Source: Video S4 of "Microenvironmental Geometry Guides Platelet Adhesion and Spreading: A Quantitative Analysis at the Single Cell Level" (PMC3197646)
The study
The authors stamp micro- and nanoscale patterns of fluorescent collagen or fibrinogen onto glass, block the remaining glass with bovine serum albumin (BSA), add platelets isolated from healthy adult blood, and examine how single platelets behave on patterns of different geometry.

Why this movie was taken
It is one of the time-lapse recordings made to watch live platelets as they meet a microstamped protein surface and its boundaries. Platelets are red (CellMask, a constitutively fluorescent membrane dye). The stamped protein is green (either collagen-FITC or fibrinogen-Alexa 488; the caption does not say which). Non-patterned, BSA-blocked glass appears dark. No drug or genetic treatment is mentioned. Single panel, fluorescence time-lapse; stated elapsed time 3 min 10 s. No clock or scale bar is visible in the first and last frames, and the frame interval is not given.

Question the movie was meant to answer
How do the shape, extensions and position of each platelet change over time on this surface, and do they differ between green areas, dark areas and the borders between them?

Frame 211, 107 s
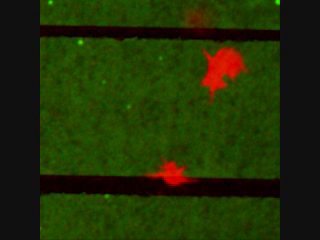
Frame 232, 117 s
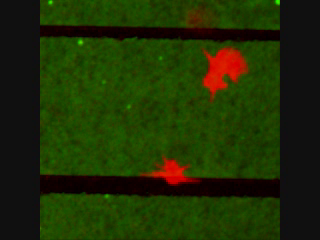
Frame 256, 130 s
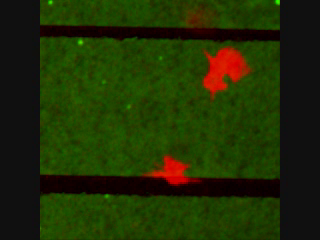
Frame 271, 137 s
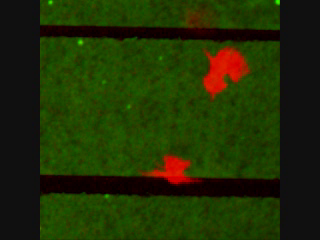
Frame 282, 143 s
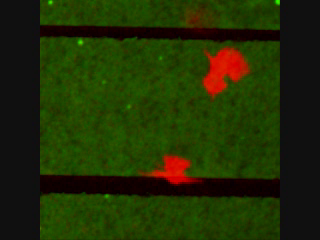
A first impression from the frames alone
A narrow pocket stays unfilled inside the sheet although it lies over ligand. Seen: as the lobe sweeps round, the former notch between projections becomes a rounded pocket. It is still open at 190 s while neighbouring membrane advanced and smoothed. The earlier notes found the protein signal there matched its surroundings before the cell spread, so missing ligand is not an obvious cause. Known: lamellipodia usually fill the gaps between filopodia. Inference: a tensed actomyosin arc, membrane curvature or local loss of branched-actin signalling may hold this edge back. Local ligand removal by the cell is a further guess.

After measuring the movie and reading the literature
A spreading platelet leaves one bay partly unfilled
A platelet flattening onto protein-coated glass left one rounded bay in its edge two-thirds open when the movie ended, although the protein there was present beforehand, and one platelet in another movie kept such a bay for about 16 minutes while it shifted.

Two limits come first. The main movie follows the rounded pocket for only about 65 s, so it cannot show whether the pocket would have closed. Nothing in these movies labels actin or myosin, so no mechanism was tested.

Platelets usually put out filopodia and then spread a thin sheet between them, and the source paper says so for its own movies. The first reader noticed a gap that seemed not to fill.

The gap is there. A notch becomes a rounded pocket of 75-78 pixels at about 120 s and is still open at the end. It is not frozen: a third of its ground was covered by 190 s and its width fell from 10 to about 8 pixels. The cell was also nearly done spreading, so the contrast with advancing neighbours is weak late on.

Lack of ligand beforehand is unlikely: the site had at least background green before the cell closed round it, though edge ringing may inflate the value. Part of the pocket stays at background red. Whether the platelet stripped protein cannot be judged in S4, because green appears dark under red.

Across three platelets measured, one (S3, upper) kept a notch for long, about 6 to 22 min at 165-224 pixels. In that cell another notch, beside the stripe border, closed in about five minutes. The lasting notch shifted with the platelet over a fixed substrate, and 147 of its 179 early pixels were later covered, so the ground could bear spreading. In S2 the concavities closed, but they were far smaller than the S4 pocket. S1 was not scored. Travel was seen in 1 of 1 lasting notch and was not shown in S4.

The best reading, about even odds, is a stretch of edge that protrudes less, left between two lobes. A tense actin arc, known in other cells (PMC8391736), could restrain it; that is inference. Slow filling remains a strong rival for S4. Half-moon polarisation with ligand removal (PMC7666582) is known in platelets. Green deficits in S3 were small, 45.6 against 47.7 and 42.8 against 45.1, so removal is neither shown nor excluded.

All four figures were viewed. Figure 3 prints the S3 notch without remark. The nearest paper opened describes irregular, filopodia-rich platelets (PMC4776100). What is left as new is one notch that persisted and moved in one cell. Twenty-minute movies of many platelets with actin and myosin labelled, with and without blebbistatin, would decide it.

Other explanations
1. Slow filling caught before completion: about 30% as the general account, about 45% for the S4 pocket alone. For: 33% covered by 190 s; S2 concavities fall to 3 px by about 15 min. Against: S3 notch near 165-224 px for about 16 min.

2. Half-moon polarisation and migration, about 20%, overlapping the best explanation. For: the S3 platelet is kidney-shaped and moves about 11 px. Against: its notch faces sideways to the motion, so it is not a classical rear; S4 shows no such travel.

3. Local ligand removal, about 10%. For: small green deficits in S3, vacated ground 45.6 against 47.7 and late notch 42.8 against 45.1. Against: these are within about one sd, and residual red is higher there (9.2 against 6.5). Not testable in S4.

4. Thin unresolved membrane, about 7%: core mean red rises to 86, but the lowest pixels stay at background.

5. Pre-existing ligand defect, about 3%: S4 green was high beforehand. Early green at the S3 notch site was not measured; that ground was later covered.

6. Display or compression artefact, under 3% for the pocket itself (three thresholds, successive images). Edge ringing could inflate the high green value.

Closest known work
Nearest: PMC4776100 (opened, passages): live platelets, filopodia-rich ones irregular in outline. Same: uneven spreading linked to filopodia. Different: strong irregularity mainly on structured substrates; no single bay followed in the passages read. Left as new: only the minute-by-minute persistence and travel of one notch on flat printed collagen, in one S3 cell.

PMC3197646 (source, opened): prints that notch in Figure 3 without remark; text reports filling.

PMC7666582 (opened, passages): platelets strip fibrin(ogen), lamellipodial edges collapse, half-moon migration. Different: clear stripping not found here.

PMC8391736 (opened, passages): invaginated actin arcs in U2OS cells. Different: nucleated cells, largely patterned substrates.

PMC10465724 (opened, passages): platelet actomyosin and traction; says filopodia are filled by lamellipodia. No bay followed in the passages read.

PMC7281675 (opened): keyword search gave no match, so it was not assessed.

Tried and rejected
Drift (at most 0.1 px). Repeated frames (39 distinct images used). Threshold choice (three values). The hull deficit in S4 depended on nearby filopodia, so a closing-based pocket was used. The coverage column in a check was divided by the whole image and is meaningless; recomputed in a check. The S4 fall in green was rejected as evidence of ligand loss because green is dark under red. S4 vacated-ground green (54 against background 66) was set aside because the mask lay within about a pixel of the cell edge; taken at face value it would favour ligand removal. S3 masks include passing platelets at some times (for example 14.0 min). The S1 crop missed most of the platelet. No calls remained for S1, the lower platelets or early green at the S3 notch.

